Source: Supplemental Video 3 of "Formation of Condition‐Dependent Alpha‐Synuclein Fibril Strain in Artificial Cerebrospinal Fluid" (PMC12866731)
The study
The authors aggregate purified recombinant alpha-synuclein (made in E. coli) in artificial cerebrospinal fluid (aCSF), which contains salts, calcium, magnesium, glucose, glutamine and human serum albumin among other components, or in plain phosphate buffer (PB), and compare the fibrils. No cells are present in this movie.

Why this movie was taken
Fibrils formed in aCSF were adsorbed on APTES-functionalized mica, washed with aCSF and imaged in liquid by high-speed atomic force microscopy (tapping mode, 250 x 250 pixels), with either aCSF or PB in the measurement cell. From the text, this appears to be one of two control recordings, presumably kept in aCSF; the solution is not labelled in the frames, so this is not certain. Single panel, no fluorescent marker: the brown-to-white colour scale is surface height in the usual AFM convention, brighter being taller, and the dark red background is the mica. The printed clock runs from 0 to 935 s, about 5 s per frame. Scale bar 200 nm.

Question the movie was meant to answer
What, if anything, happens over time to the shape, height and arrangement of surface-bound fibrils in this solution?

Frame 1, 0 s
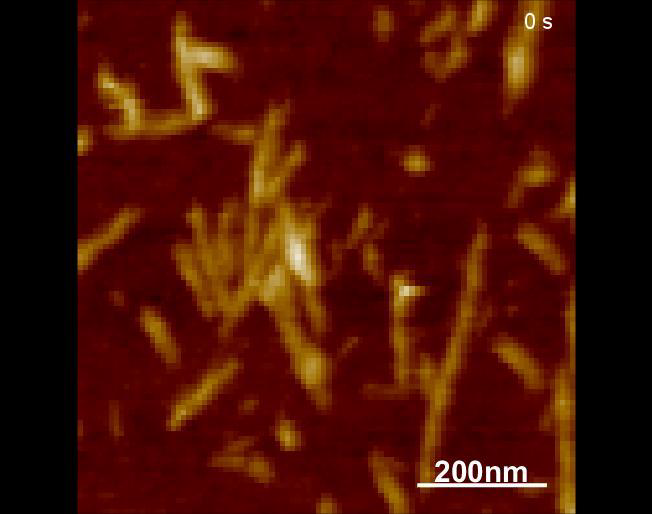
Alpha-synuclein, a disordered monomer in solution, has here been converted into amyloid fibrils. From other work, each is a stack of monomers folded into cross-beta layers, held by backbone hydrogen bonds along the axis and by packed side chains across it. The flexible, acidic C-terminal tails stay outside as a charged coat, so salt and divalent ions such as calcium can screen or bridge neighbouring fibrils, and albumin may bind too. Fibrils grow or shrink by exchanging monomer at their ends, but washing has probably left little free monomer. The positively charged APTES layer presumably holds them by that acidic coat. The recording asks whether fibrils formed in aCSF keep their shape, height and contacts in the measuring solution, or unwind, dissolve, break or rearrange.

At the start, the population is mixed: mostly straight, stiff rods of roughly 80–150 nm, one thin fibril near 400 nm, and small particles that could be fragments, oligomers or albumin. Many rods lie singly, but a central group lies side by side and crossed in a clump several hundred nanometres long. Its tallest spot probably marks fibrils stacked on one another. The angular chains nearby look like short rods meeting end to end or crossing, rather than bent fibrils. A single frame cannot show whether any of these contacts are stable.

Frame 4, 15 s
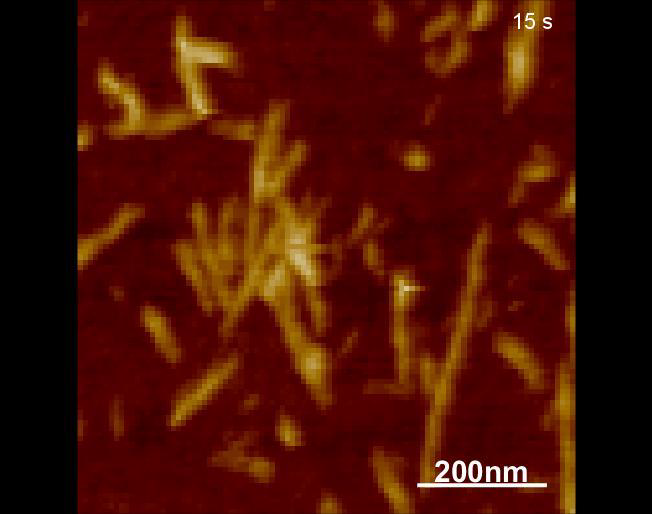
The fibrils hold their structure and most of their contacts over these 15 s. The long thin fibril keeps its length, the isolated rods keep their positions and orientations, and the angular chains keep their junctions. These contacts therefore survive repeated tapping for at least this long, but adhesion to APTES could hold crossed rods in place without any strong bond between them. Stable ends do not rule out monomer exchange: a cross-beta layer adds only about 0.5 nm, so gaining or losing a few monomers would be too small to see here.

The one candidate for movement is the tallest part of the clump, where the peak becomes lower and broader while the rods beneath keep their pattern. The upper fibril probably touches other fibrils more than the mica, leaving it freer to tilt, settle or be nudged by the tip. Scan-line streaks cross this spot at 5 and 15 s, so part of the change may be imperfect tip tracking, and material loss cannot be inferred.

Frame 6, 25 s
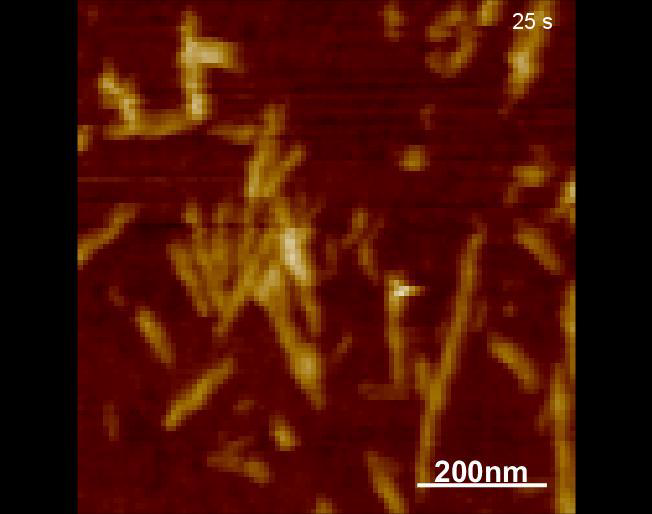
The fibrils still hold their lengths, junctions and neighbours, and I see no growth, breakage or detachment. The tallest fibril in the clump is again a narrow, high ridge by 20 s and stays so at 25 s. The lowering and broadening I noted at 15 s was therefore reversible and probably a tip-tracking effect, which weakens the idea that this fibril tilted or settled.

The upper angular chain looks straighter, and the nearby pair of short curved fibrils looks more ring-like. Neighbouring rods shift one way near the top of the scan and the other way lower down, so drift during the scan could explain most of this without any bending. Amyloid rods this short are known to be stiff, and independent bending would need more than a shared skew. So far, the contacts behave as a fixed network, held either to each other or by the APTES surface.

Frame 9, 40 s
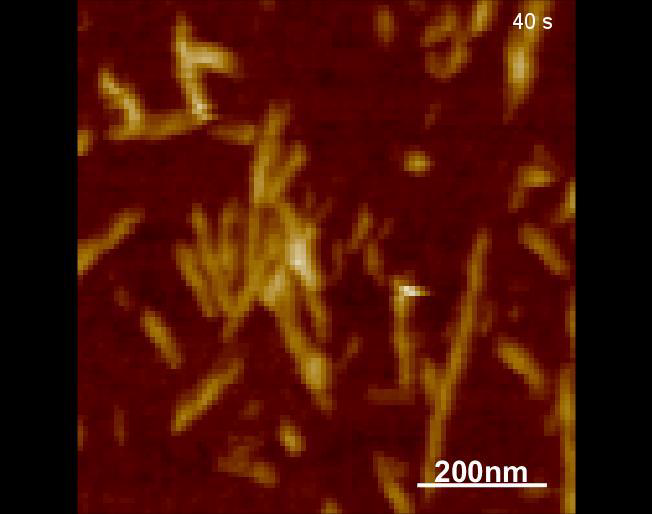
The fibrils remain intact and fixed through 40 s, with no visible growth, shrinkage, breakage or exchange of partners. The long thin fibril keeps its length and its side contact with a short rod, and the fan of rods in the clump keeps its order and spacing. These rods lie close together without merging, so any attraction between their charged coats, perhaps bridged by calcium, is not visibly zipping them into a thicker bundle. APTES adhesion probably also limits sliding.

The upper angular chain, straighter at 25 s, is bent again, and the ring-like pair has become more angular. This reversal, within a shared shift of the field, strengthens the case for scan drift over fibril bending.

The tall knob at the end of one thin rod drops at 35 s and returns by 40 s. It could be a raised fibril end or a loosely attached particle that the tip nudges or tracks poorly. Its return argues against lasting loss of material.

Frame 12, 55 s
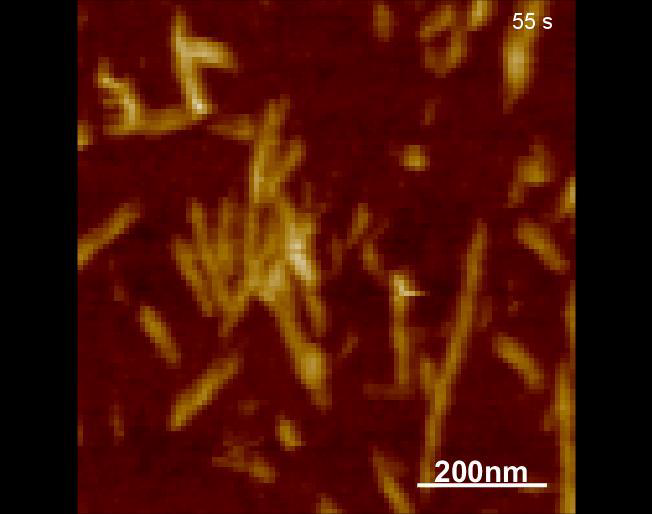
The fibrils remain intact through 55 s, with no visible growth, shortening, fragmentation or change of partners. The long thin fibril and its side contact persist, as do the fan of rods and the bent rod with its low foot, so the solution is not measurably dissolving or remodelling them on this timescale.

The upper arm of the leftmost angular chain behaves differently from its neighbours. Its edge, already slightly toothed in the first scans, smooths by 40–45 s and is comb-like again at 50 and 55 s, while its lower end keeps its junction. Neighbouring rods stay smooth, so this is not the shared drift seen earlier. The arm is probably weakly bound along its length and shifts or is pushed between successive scan lines, each lasting some tens of milliseconds, while the junction anchors it. Local tip-tracking error could look similar, and nothing has detached.

The tall knob streaks sideways, becomes compact at 50 s and streaks again, which fits a raised or loosely held end that stays attached.

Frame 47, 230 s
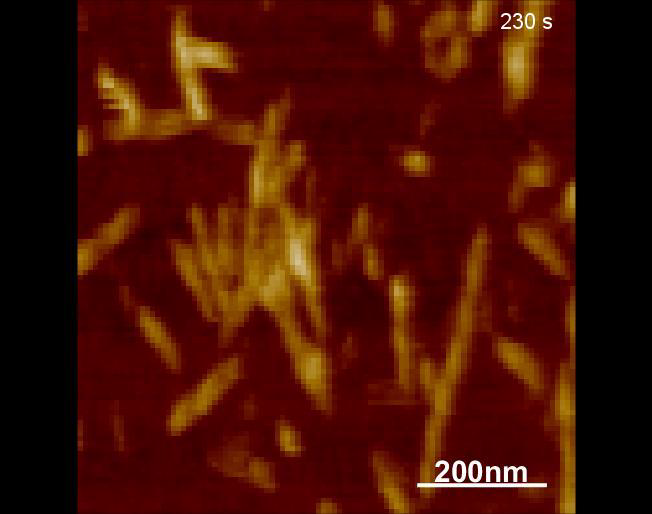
The fibrils remain intact over nearly four minutes, with no clear growth, shortening or breakage. The long fibril keeps both ends and its side contact, and the fan keeps its rods and their order. One layer adds about 0.5 nm, so exchange of roughly 20 layers (about 10 nm) per end could go unnoticed. Net growth or loss is therefore at most a few nanometres per minute, consistent with little free monomer and a stable cross-beta core.

Most motion is local and reversible. The knob is alternately compact and streaked, and the comb-like arm smooths and roughens again; both fit loosely held segments on anchored fibrils. Two low, small pieces change lastingly. A particle near the end of one isolated rod leaves its spot at about 120 s and reappears roughly 20 nm away, almost touching that rod. A thin rod beside the clump, barely detectable at first, is clear from about 90 s; it may be a fragment that settled or slid there.

The fan's gaps look less distinct and the curved pair more closed, but isolated rods also broaden from about 30 to 36 nm. A blunter tip is therefore likelier than bundling, and it makes sharper imaging a poor explanation for the new thin rod.

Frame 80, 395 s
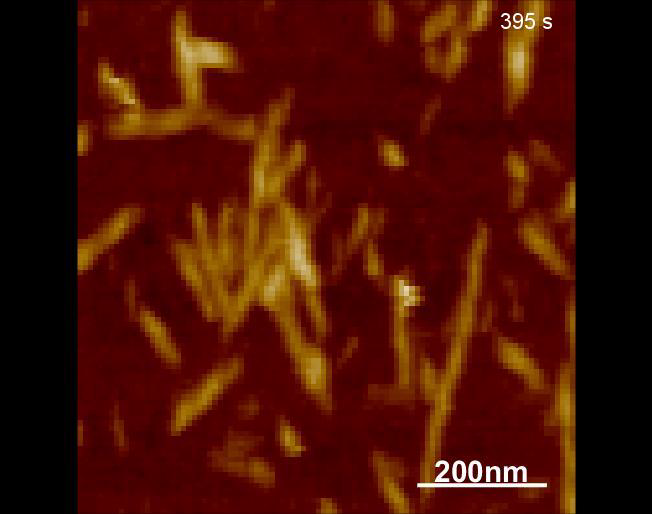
Weakly held pieces now move, and one raised fibril segment is lost, while the fibrils bound flat to the mica stay intact. At 275 s a bent feature near the field's edge switches, within about one scan, into a short upright piece beside a fainter one, and stays so. From 275 s the isolated particle alternates between its old compact shape and an elongated one reaching toward a new site, then settles there by 335 s, about 40 nm away. Neighbours do not move with it, so this is real relocation, with contacts to APTES apparently failing and re-forming.

At 295 s the tall, slanted lower segment of the upper angular chain is cut off in a streak, leaving a lower, straighter rod meeting the rod beneath. It probably lay across other fibrils and was knocked off or pressed down by the tip.

The knob is wider and offset from its rod from about 280 s; a lifted end or an attached particle is possible, and regrowth is not shown. The whole field dims briefly at 240–245 s, a tracking lapse, so a change in tip or force may have helped trigger this cluster of events.

The fan's gaps are distinct again, supporting a temporarily blunt tip over bundling. The curved pair stays closed on its once-open side, so blur alone does not explain it. The long fibril shows no clear growth or loss.

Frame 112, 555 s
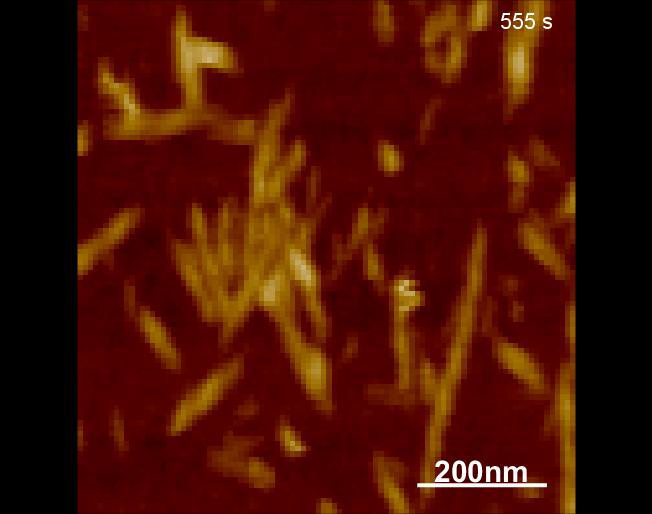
The tallest fibril in the clump loses its upper half, which appears to be pushed aside onto neighbouring rods. The ridge is whole at 400 s. At 405 s it is cut off partway, with a streak running sideways from the cut, and a new raised spot appears among the rods about 40 nm away. The ridge shortens from roughly 110 to 65 nm, while its lower end holds its place. The new spot stands out until 420 s, then flattens into the mesh, where the surface stays higher than before and the gaps look more filled through 555 s.

The upper fibril has few APTES contacts, so tapping probably snapped or dragged this half free and at least part of it settled between the rods below, which hold it there. A change completed within one or two scans, with material arriving next to it, does not fit dissolution, which would also be expected at exposed fibril ends elsewhere.

The surrounding fan keeps its rods, and the long fibril shows no clear shortening. The relocated particle stays near its new site with a slight turn. The knob keeps changing shape but remains on its rod, supporting a loose end or attached particle rather than steady growth.

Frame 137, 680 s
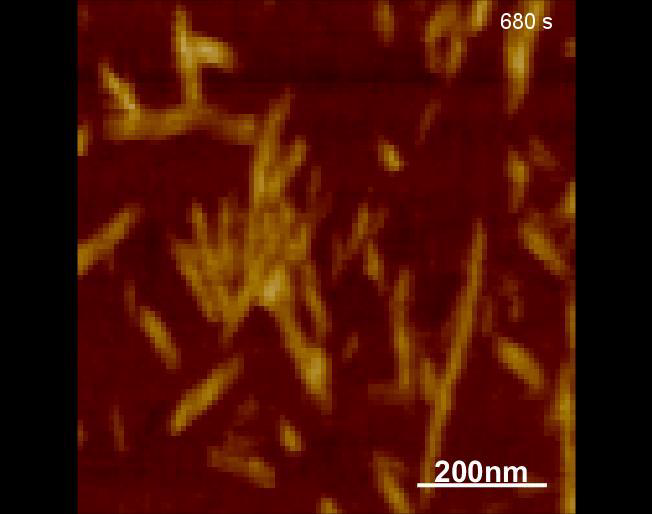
The fibril mesh is losing more of its loosely held top layer while the fibrils bound to the mica stay intact. The remnant of the tallest fibril is still a high ridge at 635 s. At 640 s a straight edge along the scan direction cuts off its upper part, and by 645 s the rest is gone and does not return. Such an abrupt loss fits a piece detaching mid-scan, probably knocked off by the tip, rather than end-by-end dissolution. The rods beneath it keep their pattern, as expected if it rested mainly on them, and a low patch remains near where its upper part lay. Unlike the first half, which left a lasting raised spot beside it, this piece is not seen landing anywhere in the field.

The knob also goes, though less abruptly. It is still tall at 600 s, then shrinks over about five scans to leave a smooth, low rod by 625 s, ending near the same place. An attached particle may have been worn away or slid off in steps, or a raised end may have settled flat. The long fibril and surrounding fan show no clear shortening, so the surface-bound fibrils appear stable.

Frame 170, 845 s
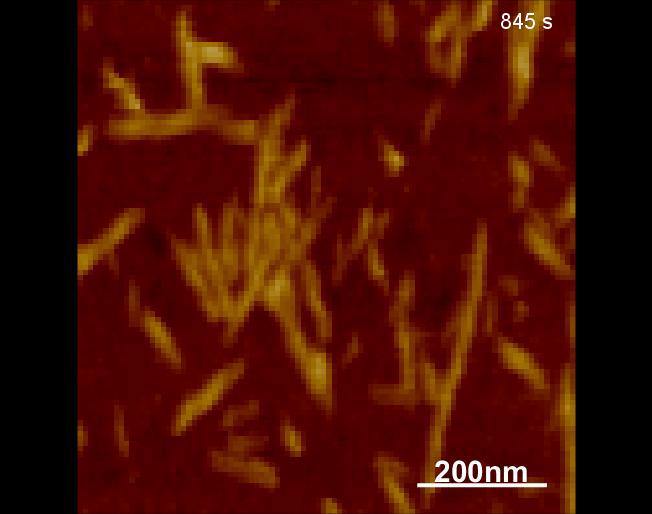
The fibrils lying on the mica keep their structure through another 165 s, but the raised layer goes on being worn down. The long fibril keeps its place and side contact, the fan keeps its rods in order, and neither the tall fibril nor the knob returns. The low patch left where the tall fibril's remnant had been disappears between 830 and 845 s, exposing a thin, diagonal rod beneath. The vertical rod of the upper angular chain drops by about a fifth at 820–830 s, and the comb-like arm also becomes lower. Isolated rods keep nearly the same height, so this is loss or flattening of stacked material rather than general thinning.

One low rod in the small cluster below the clump looks longer from about 800 s. A fragment sliding or settling there is likelier than growth, since other ends do not lengthen.

Isolated rods look slightly narrower by 830–845 s, so the cleaner outlines probably reflect a sharper tip rather than unbundling. The filled area left beside the first lost piece is still raised, which continues to support that piece having settled there.

The comb-like arm stays ragged and keeps its place, but its overlap with the rod below is less obvious. That contact may have loosened, though sharper imaging could also explain it, and the arm has not detached.

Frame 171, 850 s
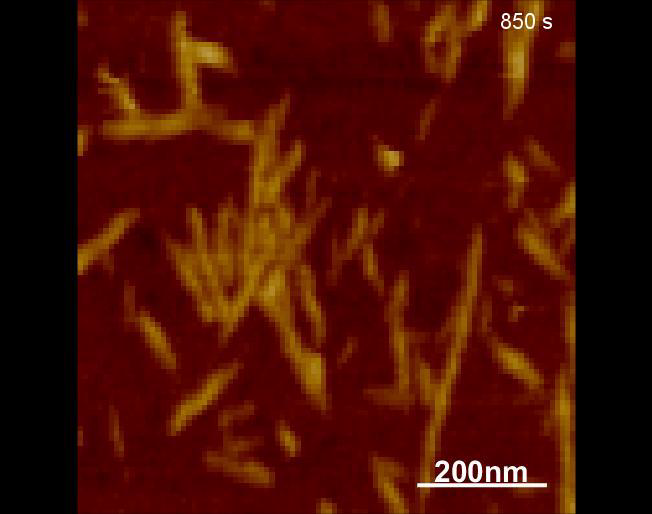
The fibrils keep their structure and contacts over these 5 s. The whole field moves together by about 8 nm, the long fibril and the fan included, back to where it lay before 835 s, so this is drift or its correction rather than fibrils sliding on APTES. Within that shared shift, the long fibril keeps its side contact, the fan's rods keep their order, and the sites that lost the tall fibril and the knob stay empty.

The only differences are in small or loosely held pieces. The relocated particle looks rounder and the comb-like arm's free end more ragged, which would fit slight rocking under the tip, but both are within their earlier flicker. The arm's lower end again appears to meet the rod beneath it, so the possible loosening I raised at 845 s is not supported. Firmly adsorbed cross-beta fibrils thus remain stable, and the earlier losses still look like detachment of poorly anchored material rather than the start of dissolution.

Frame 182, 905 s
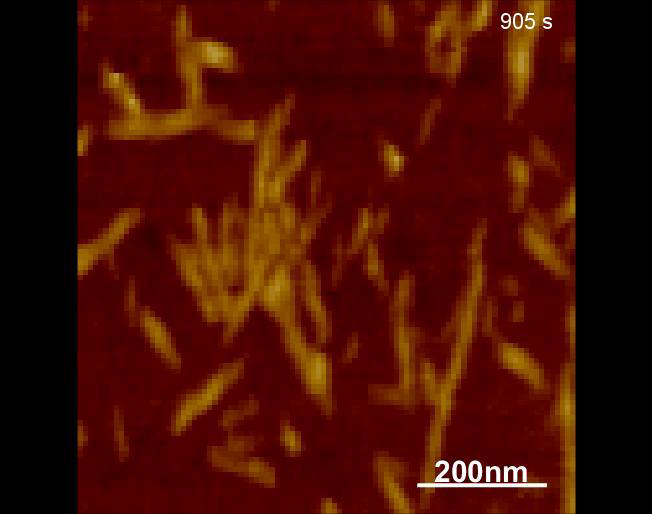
The fibrils lying on the mica stay intact through 905 s, with no clear growth, shortening or breakage. The long fibril keeps its length and side contact, and the sites that lost the tall fibril and the knob remain empty. After 15 minutes of tapping, these cross-beta rods still show no sign of dissolving in this solution.

The upper angular chain loses more of its raised layer. Its vertical rod drops between 850 and 875 s, first at the free end and then toward the crosspiece, to about the height of rods lying flat, while the crosspiece stays tall. This fits a second fibril peeled off or pressed flat from one end; it left a complete rod below, so the rod itself did not shorten.

The comb-like arm smooths around 880 s, roughens again, then shows a compact, taller free end at 905 s, while its lower end stays on the rod beneath. This fits a held base with a loosely bound free segment that rocks or lifts under the tip. The taller end is not evidence of growth. The relocated particle looks elongated again, probably another small wobble in place.

The fan's gaps look a little fuller in some scans from about 880 s, but rod width and gap contrast barely change, so I see neither bundling nor a clear change of tip.

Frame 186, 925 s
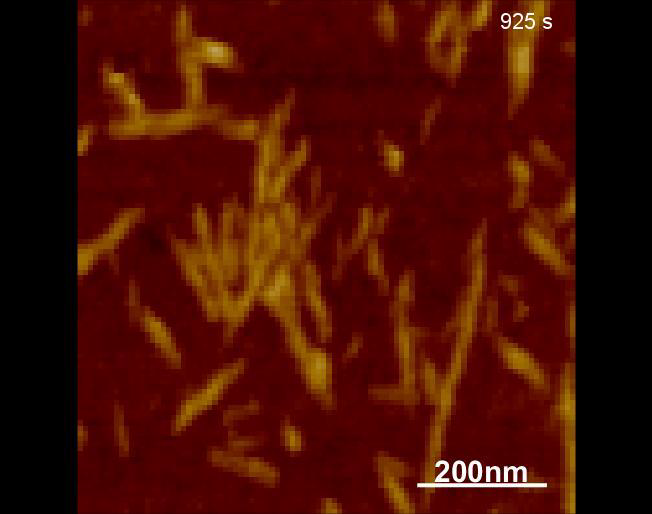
The fibrils remain intact through 925 s, with no growth, shortening, breakage or detachment. The long fibril keeps its length and side contact, and the sites of the lost tall fibril and knob stay empty, so the firmly bound cross-beta rods still resist both the solution and the tapping.

The comb-like arm's taller free end persists at 910 s, fades by 920 s and returns at 925 s. Because the arm neither lengthens nor leaves the rod beneath, this fits a loose end rising and settling about a held base better than monomer addition, although uneven tip tracking could contribute. Two low specks beside the long fibril also change outline while staying in place, as weakly held fragments or protein might.

The fan's gaps look slightly clearer than at 905 s, but the difference is within scan-to-scan variation and the rods stay in order, so there is no sign of bundling or unbundling. The upper angular chain's vertical rod stays at the low height it reached earlier, so that loss is lasting.

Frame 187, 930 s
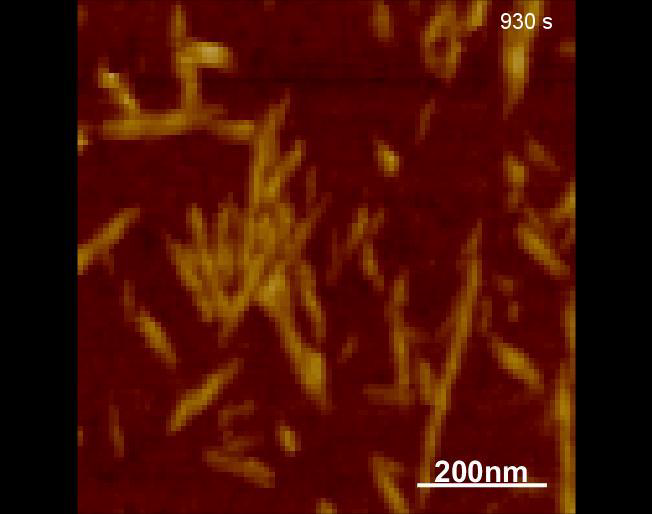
The fibrils keep their structure and contacts over these 5 s. The whole field shifts together by about 8 nm, the long fibril, fan and isolated rods included, so this is drift rather than fibrils sliding on APTES. Within that shift, the long fibril keeps its side contact, the fan's rods keep their order, and the sites of the lost tall fibril and knob stay empty.

The comb-like arm keeps its taller free end, and its base still meets the rod beneath, as expected of a loose end on a held base. The two specks beside the long fibril look more separate but stay in place, within their earlier flicker.

The long fibril's clear end lies, on average, within about 8 nm of where it began 15 minutes ago; the scale bar partly covers the other. Net growth or loss at the clear end therefore averages no more than about 0.5 nm per minute, roughly one cross-beta layer, tighter than my estimate at 230 s. Balanced monomer exchange at the ends would still be invisible.

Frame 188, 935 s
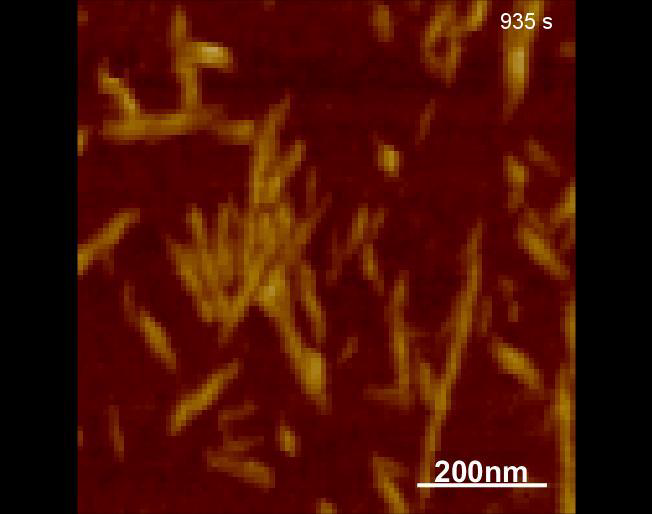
The mica-bound fibrils end the recording with their structure and contacts unchanged over these last 5 s. The long fibril keeps its length and side contact, the fan keeps its rods in order, and the sites of the lost tall fibril and knob remain empty.

Only the comb-like arm differs: its taller free end drops and its outline becomes smoother and more continuous, while its base still meets the rod beneath. Because this height has come and gone before, it fits a loose end rising and settling, or uneven tip tracking, better than gain or loss of monomer.

Over 935 s, then, this solution causes no visible dissolution, unwinding or bundling of firmly adsorbed cross-beta fibrils. The lasting changes are in small pieces and in raised segments stacked on other fibrils: the clump's tallest fibril, the knob and the upper layer of the angular chain, probably removed, pressed flat or shifted by tapping. The curved pair has also slowly closed. APTES adhesion may itself suppress rearrangement, so this stability may not carry over to fibrils free in solution.

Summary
Alpha-synuclein monomers are stacked here into cross-beta fibrils, known from other work to be held by backbone hydrogen bonds and packed side chains. Charged tails coat them, and APTES probably grips that coat. Rods lying flat on mica keep their positions, shapes and neighbours for 935 s, with no visible growth, dissolution, unwinding or bundling. Raised and weakly held pieces are less stable and go in steps. The tall lower segment of an angular chain is lost at 295 s, and its vertical rod drops further at 820–830 and 850–875 s. The clump's tallest fibril loses its upper half at 405 s, at least part of it apparently settling about 40 nm away, and the rest at 640–645 s. A tall knob shrinks away between 600 and 625 s. An isolated particle wavers from 275 s and settles by 335 s at a site about 40 nm away. Such local, stepwise losses fit detachment or flattening, probably aided by tapping.

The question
The movie answers partly. Shape and arrangement of firmly adsorbed fibrils are stable. The long fibril's clear end stays within about 8 nm throughout. Supplemental Video 4 proves to be a neighbouring, overlapping view of the same scan up to 560 s; there both ends are visible and the fibril stays near 428 nm. Height divides by support: isolated rods stay within about 10% of their starting brightness on the height scale, while stacked features fall to roughly a third to two thirds. A uniform thinning is therefore unlikely, though the scale is not calibrated in nanometres. Stability is not universal even in this scan: in the neighbouring view a bent fibril stack breaks between 10 and 20 s. This movie cannot separate solution from tapping or APTES adhesion, and its solution is unlabelled. Video 4 cannot serve as the other solution. The wider-field recordings show the contrast: in Video 1 fibrils break up and pieces become mobile within 160 s, while in Video 2 the network largely persists.

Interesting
1. Several changes cluster at 275–335 s, namely the particle's move, the bent piece's switch at the edge, the chain's lost segment and the widened knob, soon after a field-wide tracking lapse at 240–245 s. A changed tip or force may have triggered them, but nothing in the movie reports force. Varying tapping force and counting moves by particle size would test this.

2. The two curved short fibrils, open on one side at the start, gradually close into a ring-like shape and stay so after the tip sharpens again, so blur alone does not explain it. Whether their ends touch or merely lie close is beyond this resolution. Drift-corrected imaging with finer pixels, with and without calcium, would show whether contacts form and need bridging.

3. Thin, low rods become visible beside the clump by about 90 s, while imaging was getting blunter, and in a small cluster at about 800 s. A low particle also shifts about 20 nm to the end of an isolated rod near 120 s. Small fragments probably slide or settle, but adsorption from solution is not excluded. An unscanned neighbouring area and labelled monomer would help.

